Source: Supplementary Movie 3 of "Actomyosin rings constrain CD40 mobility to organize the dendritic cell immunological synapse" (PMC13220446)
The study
The authors place mouse bone marrow-derived dendritic cells, matured with LPS, on coated glass that imitates contact with a T cell, and study how the receptor CD40 is arranged and moves in the contact.

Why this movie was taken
It is a FRAP (fluorescence recovery after photobleaching) example. The cell expresses CD40-mGFP and sits on glass coated with anti-MHCII antibody plus CD40L, the CD40 ligand. TIRF imaging shows only signal close to the glass. A rectangular band across the cell is bleached with a 488 nm laser, and the cell is then followed. Single panel, apparently inverted grey (darker = more signal). Labels mark the phase, such as "Before" and "Recovery"; the clock runs 00:00 to 15:00, apparently min:s. Methods give one image per 20 s. Caption scale bar 20 µm, not visible in the first and last frames.

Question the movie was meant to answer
Does CD40-mGFP signal return after bleaching, how fast, and does this differ between regions of the contact?

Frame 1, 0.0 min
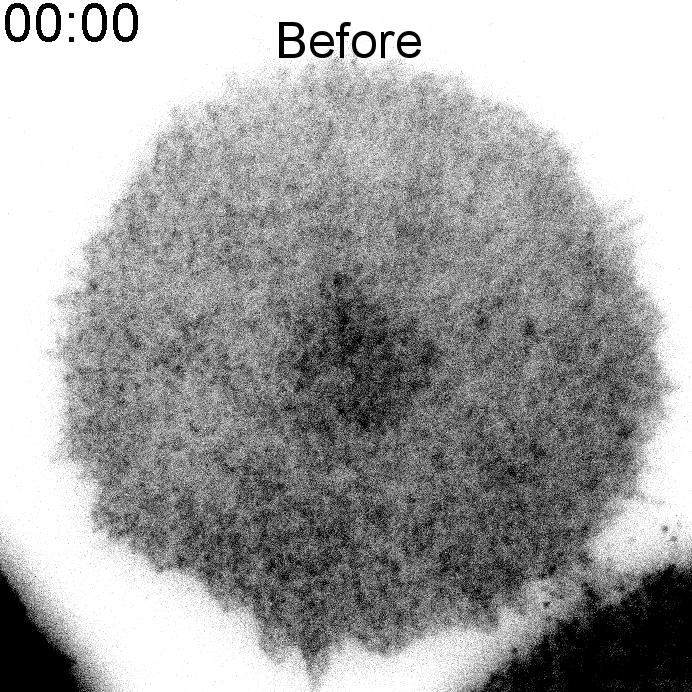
The dendritic cell has spread on the coated glass as if gripping a T cell, forming a broad, nearly round contact with short spiky protrusions at its rim. On a real T cell, CD40L engages CD40, a TNF-receptor family member that clusters when bound and signals through TRAF adaptors to support dendritic cell survival, cytokine production and T cell priming. Here anti-MHCII stands in for engagement of antigen-presenting molecules, and CD40L is held on the glass, so bound CD40 may be trapped.

Before bleaching, CD40-mGFP occupies the whole contact but is denser in a central patch, with a fine mottle elsewhere and somewhat more signal toward one side of the periphery. The central patch fits a synapse-like accumulation of receptor, although tighter apposition to the glass or CD40-carrying vesicles just above the membrane would also raise the TIRF signal. The intense areas beyond the rim are probably neighbouring, more strongly expressing cells.

A still image cannot tell trapped receptors from ones constantly exchanging. Bleaching a band across the cell will test this: mobile CD40 should diffuse in from unbleached membrane, vesicle delivery could add fresh receptor, and ligand-bound or otherwise anchored CD40 should leave the band dim, perhaps differently in centre and periphery.

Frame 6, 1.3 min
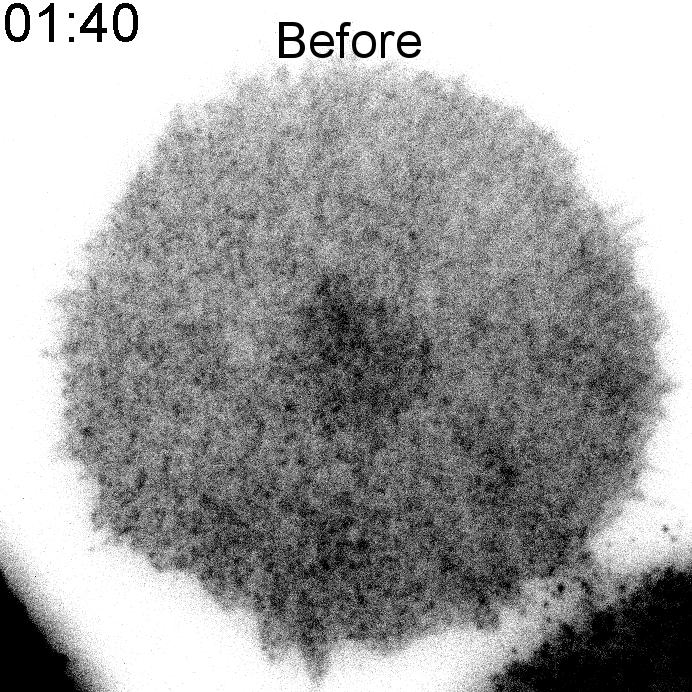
The contact is close to steady state during this pre-bleach period: by 1:40 on the clock, the dendritic cell has neither spread nor retracted noticeably, and many of its rim spikes hold their positions, as expected of a cell firmly held by the coated glass. That gives a useful baseline, because later recovery is less likely to reflect the cell simply changing its footprint.

CD40-mGFP keeps its large-scale pattern, with the central patch still present and more receptor toward the same side of the periphery. The patch looks slightly less sharply set off, falling from about 1.5 to 1.4 times the density around it. The fine mottle is partly rearranged from one image to the next, but a good part of it stays in the same places across all 100 s. Some small CD40 clusters may therefore be shifting or exchanging, while others sit at lasting sites such as folds or close contacts with the glass; image noise and a fixed unevenness in illumination contribute, and 20 s sampling is too coarse to track clusters. A stable pattern need not contain immobile receptors; no bleach has yet tested this.

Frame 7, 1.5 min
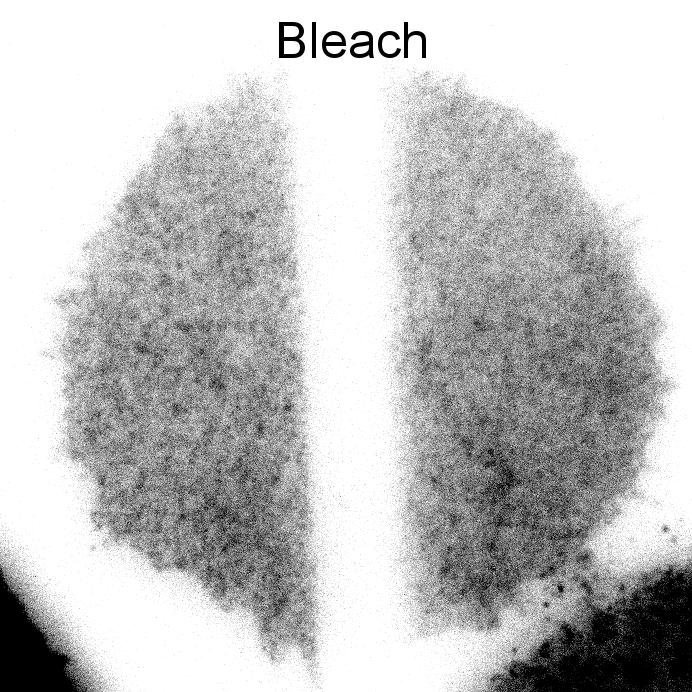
The dendritic cell still has its CD40 in place, but the laser has destroyed the GFP chromophores in a band running rim to rim. CD40-mGFP signal there falls almost to background, taking out about 28% of the contact's total, so returning signal will mainly report unbleached receptor entering from elsewhere. The band removes nearly all of the central patch as well as periphery at both ends, so this one cell can compare the two regions.

The cell's outline and flanking spikes hold their positions, arguing against detachment or retraction as the cause of the loss. The flanks look about a fifth paler, but the neighbouring cells dim in the same image, so a field-wide imaging change explains most of this better than loss of receptor from the flanks. One band edge is sharp and the other grades off over a wider strip; such asymmetry more likely reflects the beam's profile than diffusion, which should soften both edges. No recovery is evident yet, so CD40 mobility remains undecided.

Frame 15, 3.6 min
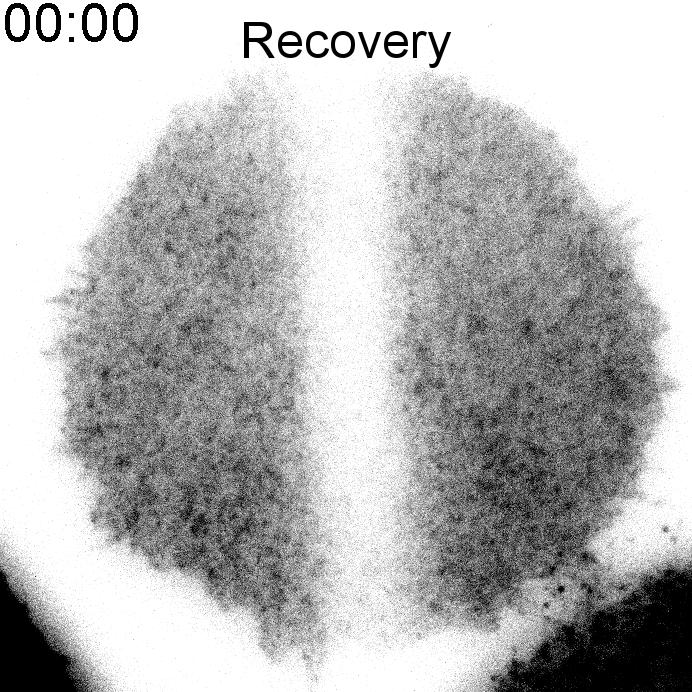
CD40-mGFP is already moving back into the bleached band, so at least some of the receptor is mobile despite CD40L on the glass. Both band edges have softened about their original positions: the strip gains signal just inside each edge and the flanks lose some just outside, while the midline stays nearly empty. That is what lateral diffusion from the flanks predicts. Vesicle delivery would more likely add spots throughout the band, and none stand out. GFP's reversible dark states, a known source of false recovery (PMC4169462), would add an even return, not this gradient.

The CD40-rich end of the band has regained roughly a tenth of its former signal, while the centre and the sparser end are both still close to empty. A richer local supply may explain that, as may receptor entering around the rim from the upper cell surface. The flanks and the neighbouring cells have regained most of the signal they lacked in the bleach image, so that dip was largely an imaging change. The footprint is unchanged. The clock restarts at 00:00 after a single held bleach image, so the exact time since bleaching is unknown; the modest softening suggests tens of seconds, not minutes.

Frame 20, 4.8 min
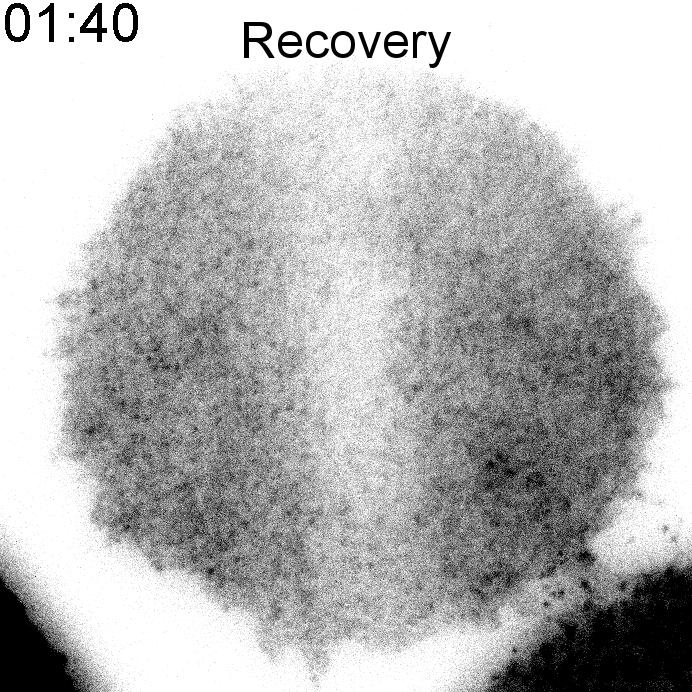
CD40 keeps flowing into the bleached strip, and within 1:40 of recovery CD40-mGFP spans the contact from flank to flank, so a substantial share of the receptor is mobile despite CD40L on the glass. The strip fills progressively, its borders blurring and its nearly empty midline gaining signal, without bright spots arriving. The flanks pale, especially next to the band, while the total signal in the contact stays level. The cell is therefore mainly redistributing receptor it already had against the glass: the flanks' loss is the strip's gain, leaving little room for imaging bleach or for large net delivery from vesicles or the upper surface, unless these happen to cancel.

The CD40-rich end is clearly ahead, at about 40% of its former signal against 15-20% in the centre. The sparser end holds no more signal than the centre, but is modestly ahead relative to its own pale flanks. Local entry around the rim could help the rich end; slower movement or stronger retention could hold back the centre, which also started with more receptor to replace. Slow exchange and an immobile, ligand-held fraction cannot yet be separated. The footprint holds steady.

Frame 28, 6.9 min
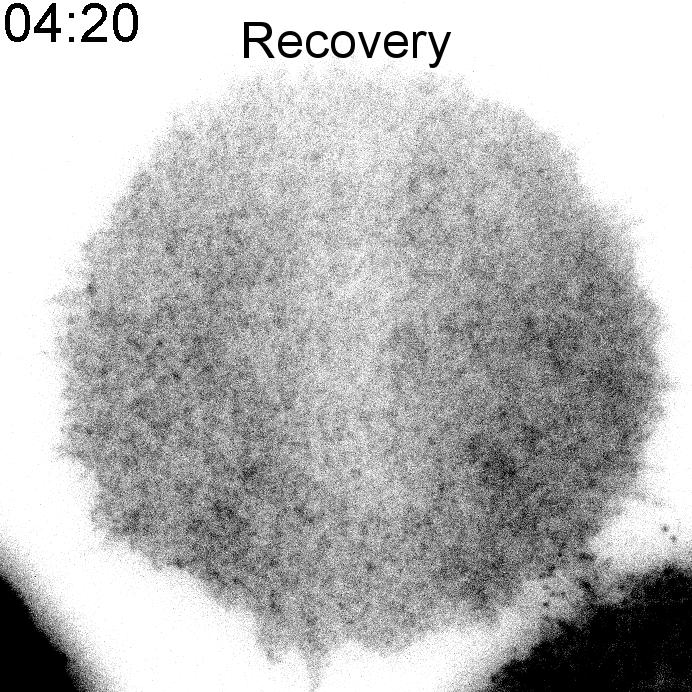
CD40 is still redistributing between the flanks and the bleached strip, but more slowly as the difference between them shrinks. By 4:20 the strip's centre has nearly doubled its 1:40 signal and stands at just over half the level of its flanks, leaving a pale trough. The flanks pale a little further, the total in the contact barely changes, and no bright spots appear in the strip, so lateral diffusion remains the main route and imaging bleach is minor. Filling over minutes is not by itself a sign of binding, because a freely diffusing membrane receptor also needs minutes to cross a wide strip; slowing by ligand has to be judged against cells without CD40L.

The rich end now almost blends with its surroundings. The sparser end, though faint, is about three-quarters of the way to its own flanks, so the centre is the laggard. The original central patch has not re-formed. Beside the centre, a step survives along one edge, and a dense area in that flank largely persists. These could be slower, ligand-held CD40, or places of closer contact with the glass. Recovery has not clearly reached a plateau, so the immobile share remains unsettled.

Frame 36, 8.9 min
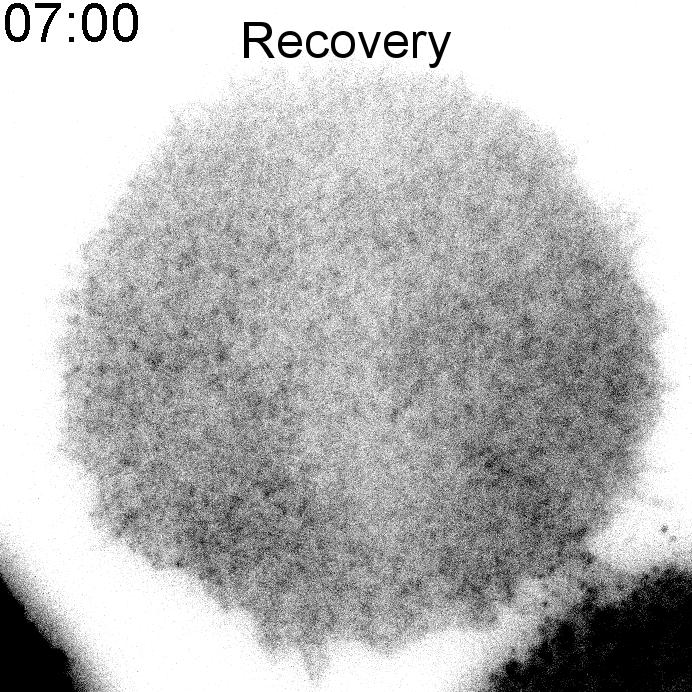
CD40 exchange between flanks and strip continues toward balance. Between 4:20 and 7:00 the centre of the strip gains a further sixth or so of CD40-mGFP signal, while the flanks pale by only a few per cent. The trough is thus losing contrast mainly because receptor is still arriving. The neighbouring cell shows no lasting fade over this interval and the contact's total falls only about 2%, so imaging bleach has little part in it.

Toward the sparser end, the strip's border with the flank has largely dissolved. Beside the centre, and slightly toward the sparser side, a step remains, and the dense area in that flank flickers in fine detail but stays roughly in place. A difference like this can simply be diffusion not yet complete, or the lopsided density the cell had before; some CD40 held by ligand, or closer contact with the glass, could also maintain it. The central patch is still absent, consistent with slow central exchange, but a plateau has not been established. The footprint remains steady.

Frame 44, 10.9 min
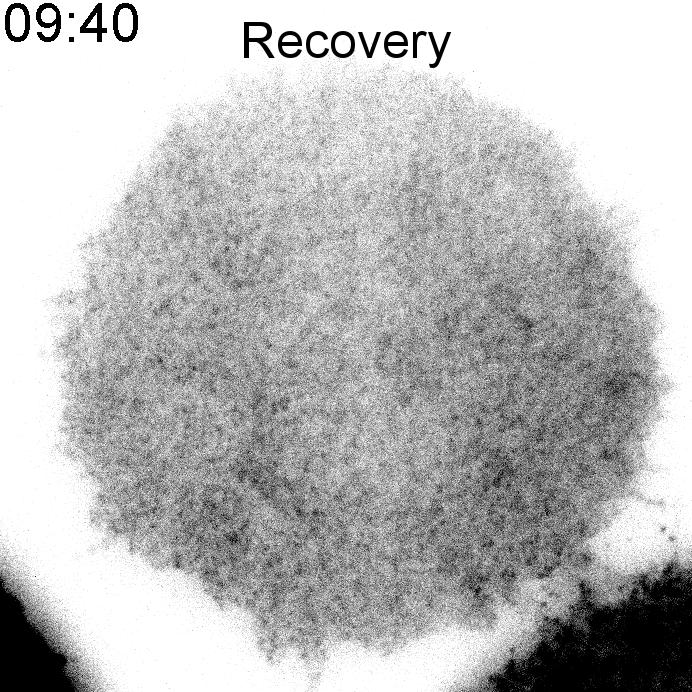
CD40 redistribution has entered a slower late phase: between 7:00 and 9:40 the centre of the strip gains roughly a tenth in CD40-mGFP signal, and the flanks pale by a similar or slightly smaller share, so the trough shrinks from both sides. The edge of one neighbouring cell fades, but the other neighbour does not, and this contact's total falls only 1-2%. That points to a local change in the first neighbour's contact, such as its edge lifting, and not to strong imaging bleach across the field. Receptor is still entering the strip, and no plateau has been reached.

A step persists beside the centre and slightly toward the sparser side; nearer the sparser rim the border is hardly traceable. The step may reflect CD40 that exchanges slowly, perhaps through repeated binding to CD40L, although the cell's original lopsided density and uneven contact with the glass could maintain it. The dense area in the adjacent flank fluctuates from image to image but keeps its place and contrast. The central patch has not re-formed, and the cell remains firmly spread.

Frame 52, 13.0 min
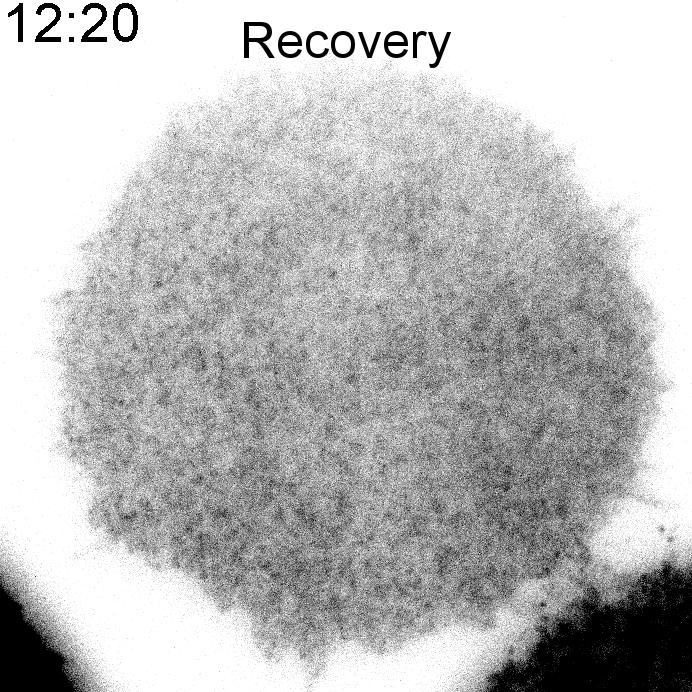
CD40 has mixed across the contact almost to completion: between 9:40 and 12:20 the centre of the strip gains close to a fifth in CD40-mGFP signal, more than in the previous interval, while the flanks pale only slightly. The strip is now hard to distinguish from its flanks, with a faint pale remnant near the centre, on the sparser side. The step beside the centre has blurred into a shallow gradient, which persists mainly next to that remnant. Because receptor is visibly arriving, slow exchange fits better than a large, permanently trapped pool in that flank.

The older asymmetry outlasts the bleach, with CD40-mGFP sparse toward one end of the former band and denser toward the other, in strip and flanks alike. Receptor entering the strip thus seems to adopt the local density, probably set by contact closeness or binding. The central patch has not returned, so some central CD40 may be replaced very slowly, or the patch may have dispersed.

Short streaks in the denser flank appear and vanish, perhaps membrane folds touching the glass. The footprint holds.

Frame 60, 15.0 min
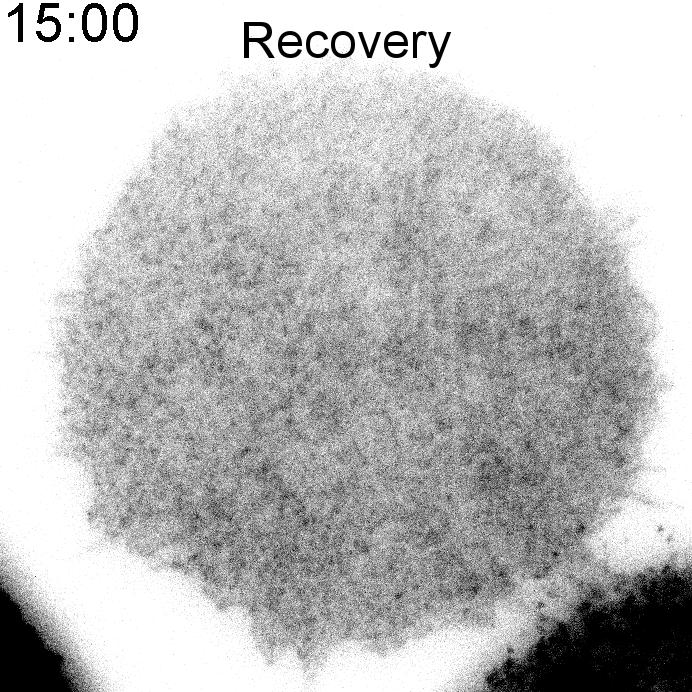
CD40 exchange has brought the former strip close to balance with its flanks. Net CD40-mGFP redistribution between 12:20 and 15:00 is small, and the strip no longer has a clear border, only a vague pale area near the centre. Most visible change is local: denser patches and short streaks toward the CD40-rich end wax and wane within tens of seconds over a more lasting pattern. That is faster than the strip filled, so membrane moving nearer to and away from the glass is a likely cause, though short-range clustering could contribute.

Overall, CD40 returned over minutes by spreading from the band's edges, fastest at the CD40-rich end and slowest at the former patch. CD40L on the glass therefore does not lock most of the receptor in place. In the study's companion movie of a cell without CD40L, a band of similar width filled roughly two to three times faster, so repeated binding and release may slow CD40 here; single CD40L-CD40 bonds last only about 3 s (human proteins, PMC12276331). That is one cell each, with magnification assumed equal. The central patch never re-formed, leaving room for a slow or immobile central fraction.

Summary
The dendritic cell grips coated glass that stands in for a T cell, and its CD40 can meet CD40L held there. Before bleaching (clock 00:00-1:40), the cell held a steady, round footprint, with CD40-mGFP across the contact, a denser central patch, and more receptor toward one side. The laser then destroyed the GFP signal in a rim-to-rim band, removing about 28% of the contact's total and nearly all of the patch, while the outline stayed put.

On the restarted clock, CD40 was already spreading in from the band's edges in the first recovery image. It spanned the contact by 1:40, with the CD40-rich end well ahead, and the centre reached just over half the flank level by 4:20. The flanks paled as the strip filled, while the contact's total stayed level for about five minutes and fell only about 9% by the end. Lateral redistribution within the contact therefore explains most of the return, with little net delivery or imaging bleach unless these cancelled. Exchange slowed, but the centre kept filling until about 12:20, when strip and flanks were nearly balanced. The lopsided density returned, but the central patch did not.

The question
The movie answers it in part. Signal clearly returns: corrected for the contact's total, the strip outside the patch regains about 90% of its former share by 15:00, so most CD40 is mobile despite CD40L. Counted from the first recovery image, which probably came tens of seconds or less after the bleach, half of the strip's return takes about 3 min. Regions differ: the half-way point comes at about 1:40 at the CD40-rich rim and 3:40 at the former patch, which regains about 80% of its share. The sparser end falls between. In the companion movie of a cell without CD40L, a similar band is half refilled in about 1 min and its ends also fill ahead of its centre. CD40L may thus slow CD40 two- to threefold without trapping it, and the end-before-centre order does not require ligand. This is one cell each, and equal magnification is assumed because this movie shows no scale bar. Display clipping limits precise values.

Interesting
1. The central CD40 patch did not re-form. Its receptor may still be in place but bleached and exchanging very slowly, or the patch may have dispersed. In the study's first movie, another cell on CD40L builds such a patch within minutes and keeps it for over ten, which mildly favours slow exchange. I am confident it is absent, not why. Photoconvertible CD40 would track the original receptor.

2. CD40's old asymmetry reappeared among incoming receptor, and even part of the fine mottle returned to its former places in the strip. A lasting template, such as closer membrane contact or uneven ligand, could set local density, though uneven illumination could imitate some of it. I am fairly confident of the pattern. Imaging a membrane dye and labelled CD40L in the same cell would separate these causes.

3. A small dense area in one flank, away from the strip, is faint before the bleach and visible at the bleach and again at 4:20, 9:40 and 15:00, although its fine detail changes. It could be an adhesive site where the membrane stays close, or a CD40 cluster with exchanging members. I am only moderately sure it is one structure. Spot-bleaching it alongside actin and adhesion markers would test this.

